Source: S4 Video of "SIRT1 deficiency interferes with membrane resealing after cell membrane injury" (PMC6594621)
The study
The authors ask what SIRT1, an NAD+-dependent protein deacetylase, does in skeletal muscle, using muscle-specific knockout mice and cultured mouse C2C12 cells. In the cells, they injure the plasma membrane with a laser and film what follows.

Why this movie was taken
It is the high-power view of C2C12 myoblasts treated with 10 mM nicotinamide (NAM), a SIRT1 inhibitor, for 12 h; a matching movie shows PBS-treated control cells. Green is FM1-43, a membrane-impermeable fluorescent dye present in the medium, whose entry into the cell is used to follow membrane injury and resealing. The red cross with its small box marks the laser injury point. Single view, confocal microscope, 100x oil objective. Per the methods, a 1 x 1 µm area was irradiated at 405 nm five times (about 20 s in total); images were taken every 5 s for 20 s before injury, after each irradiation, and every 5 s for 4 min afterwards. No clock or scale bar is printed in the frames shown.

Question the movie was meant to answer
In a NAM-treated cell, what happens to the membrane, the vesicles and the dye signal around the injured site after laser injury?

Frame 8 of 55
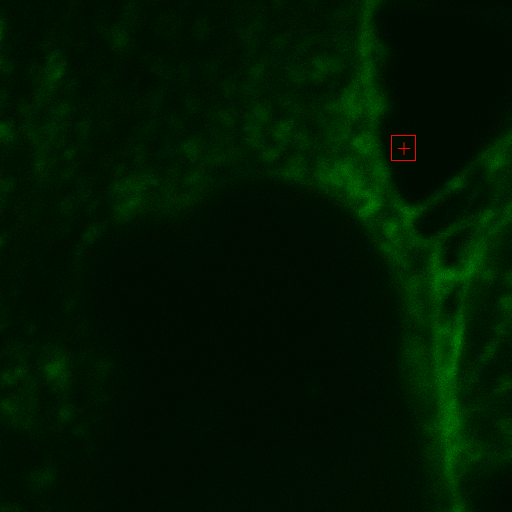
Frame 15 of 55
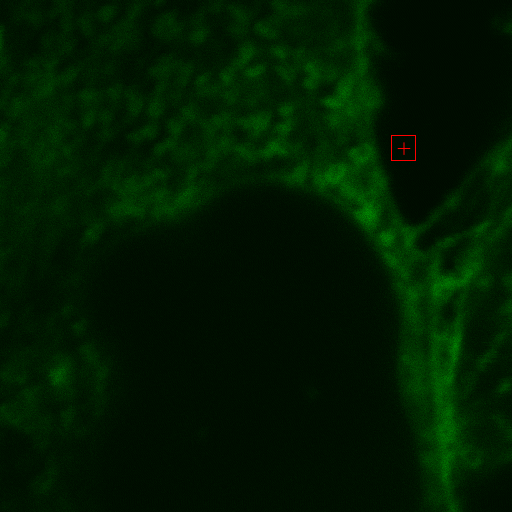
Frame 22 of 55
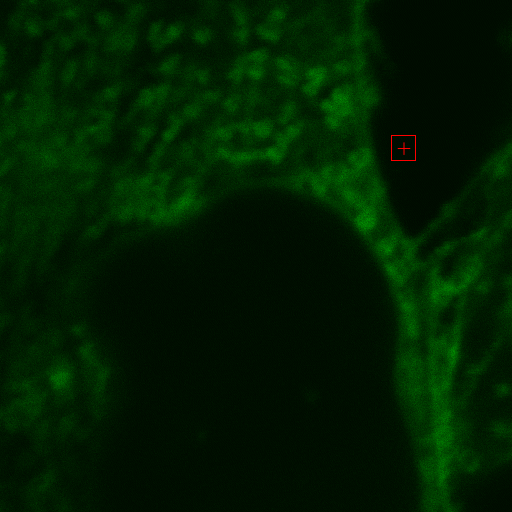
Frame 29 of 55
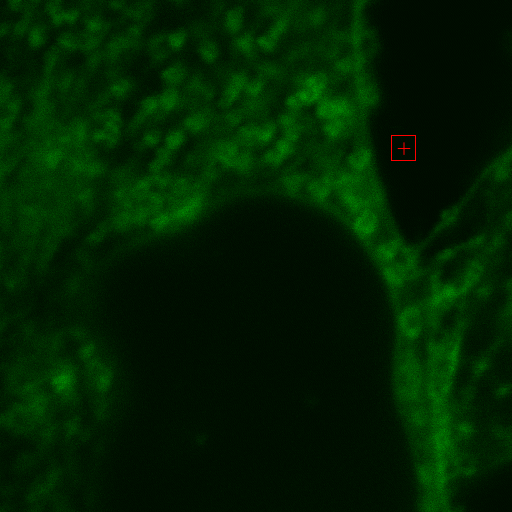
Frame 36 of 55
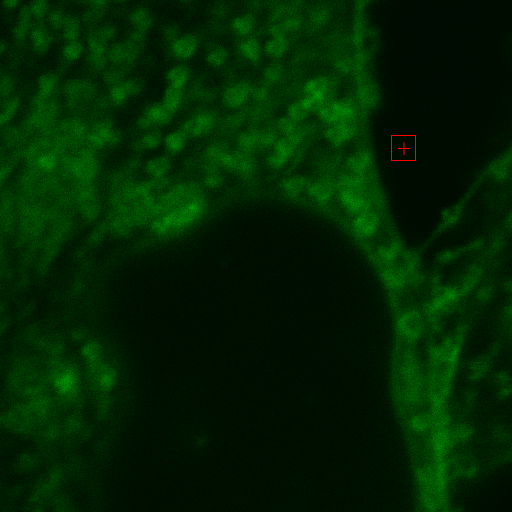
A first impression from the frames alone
FM1-43 gain slows but never plateaus, and the region of strongest gain moves inward. Seen: dye rises abruptly inside the mark between frames 5 and 6, then spreads and keeps increasing to frame 55. The strip at the edge levels early, while the band one box width inside, the perinuclear patch and the far cytoplasm keep brightening. By my earlier notes, half of the total gain came after frame 22, and the late rate was a little under half of the frame 8-15 rate. Known: in other myoblasts a plateau marks resealing. Inference: a slow-sealing or residual small leak is the simplest reading. Early local levelling with late deep gain could also mean a sealed hole, with trapped dye moving between membranes. Whole-cell dye gain mixes these two processes.

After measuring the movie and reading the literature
Dye signal keeps rising in the wounded cell
After a laser wound, green dye signal spreads inward through the cell and is still rising when the film ends, but the film alone cannot tell a lasting leak from a closed wound whose trapped dye slowly brightens.

The deciding experiment, removing or adding dye a minute after the wound, is not in these files, and the best available substitute, model fitting, came out undecided.

What is seen is clear. FM1-43 glows in membranes, so a wounded cell lights up from the wound inward. In this one NAM-treated myoblast the signal is flat for five frames, jumps at frame 6 and still rises at frame 55. In-cell rate falls from 1.38 to 0.45 grey levels per frame. The reader's half-gain frame and late-rate ratio hold for the whole field.

The spatial wording needs correction. Near shells gain most by frame 8 and far shells almost nothing, but the centre of gain moves inward only until about frames 13-19; afterwards brightening is nearly uniform. The edge strip pauses in frames 7-12 and then climbs again.

The cause is not settled. If the wound had closed and already-bright dye were only spreading, the wound side should dim. It does not, and that model fits worse than an open source in 4 of 4 movies, though only modestly in the PBS cell. But a wound that closed at once, leaving dim dye that brightens over about two minutes, fits this movie slightly better than a declining leak (1.99 against 2.51, with one more parameter) and the whole-cell NAM movie equally. My earlier success with a supplied near zone assumed the supply. I still favour a leak at about 55%, because FM dyes normally bind membranes quickly and the whole-cell gain more than triples after frame 20 even after neighbour subtraction. Some background uptake contributes.

The pattern is not specific to NAM. It appears in 3 of 5 other movies opened, including the PBS high-power cell; the other two took up little dye. The PBS cell's near-wound dye falls, but so does that of the Sirt1-siRNA cell. With one high-power cell per condition, no treatment comparison is possible.

The source paper plots whole-cell curves still rising to 280 s and reads them as poor resealing. The nearest other paper states that a plateau means repair and unabated rise means failure; another reports entry past two minutes in ANO5-deficient cells. What remains is a description by distance from the wound and a caution: curve shape alone does not tell a leak from slow brightening of trapped dye. That makes this an ordinary, already reported kind of result.

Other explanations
Sealed wound, trapped dye slowly brightening (delayed binding, or uptake into organelles): about 27%. For: the equal or better fits above; bright bodies enlarge and round up. In S10 it also fits slightly better than the open source (3.96 against 4.43), in S3 worse (4.54 against 3.53). Against: FM dyes normally enter exposed membranes within seconds (established knowledge), whereas the fitted conversion takes about two minutes, and in S2 the fitted rate sits at the slowest value tried.
Sealed wound, already-bright dye only redistributing: about 7% in the NAM cell. Against: worse than the open source in 4 of 4 movies fitted, no near-zone fall. For: in PBS S3 the gap is small (4.92 against 3.53), and its 24-45 px strip falls from 38.3 (frame 8) to 18.7 (frame 55) while deeper zones rise; organelle or edge movement could also do that.
Endocytosis or background staining: about 8% as the main cause, some share likely. For: uninjured neighbours brighten in S2 and S3. Against: S9 is flat, and the pre-injury frames are flat.
Focus, gain or display artefact: about 3%.

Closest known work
PMC6594621 (source, opened): same cells and assay; whole-cell curves given, distance-resolved kinetics not found.
PMC7432481 (opened, nearest for the reading): FSHD myoblasts, laser injury, FM1-43; plateau means repair, unabated increase means failure, and signal rises as dye binds internal membrane. Differs in disease and, in the passages read, has no spatial analysis.
PMC6639303 (opened): ANO5-deficient myoblasts; entry normally ends within a minute and continues beyond 2 min in patient cells.
PMC4942495 (opened): dye entry after laser disruption compared across cell lines; no distance-resolved model in the passages read.
PMC4546166 (opened, no matching passage; not used).
Left as new: only the distance-resolved description in these few cells, and that its shape does not identify whether the wound is sealed.

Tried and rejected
Diffusion with an imposed near zone: describes spread but presupposes supply, so no longer used as evidence for an open hole; it overpredicted the late main-movie total (49.9 against 43.8). First free-source fits hit the top of the diffusion range in all four movies and were replaced by a wider range, where the dim-dye fit in S3 still sits at the top and S2 still fits poorly. Bright-dye redistribution alone fitted worse in 4 of 4 movies. NAM-specificity rejected: PBS S3 still rises at 0.24 per frame late, 22% of its early rate. Absolute diffusion coefficients dropped because the high-power pixel size is not given. A first edge tracker failed, replaced in a check. Saturation and lamp drift rejected.

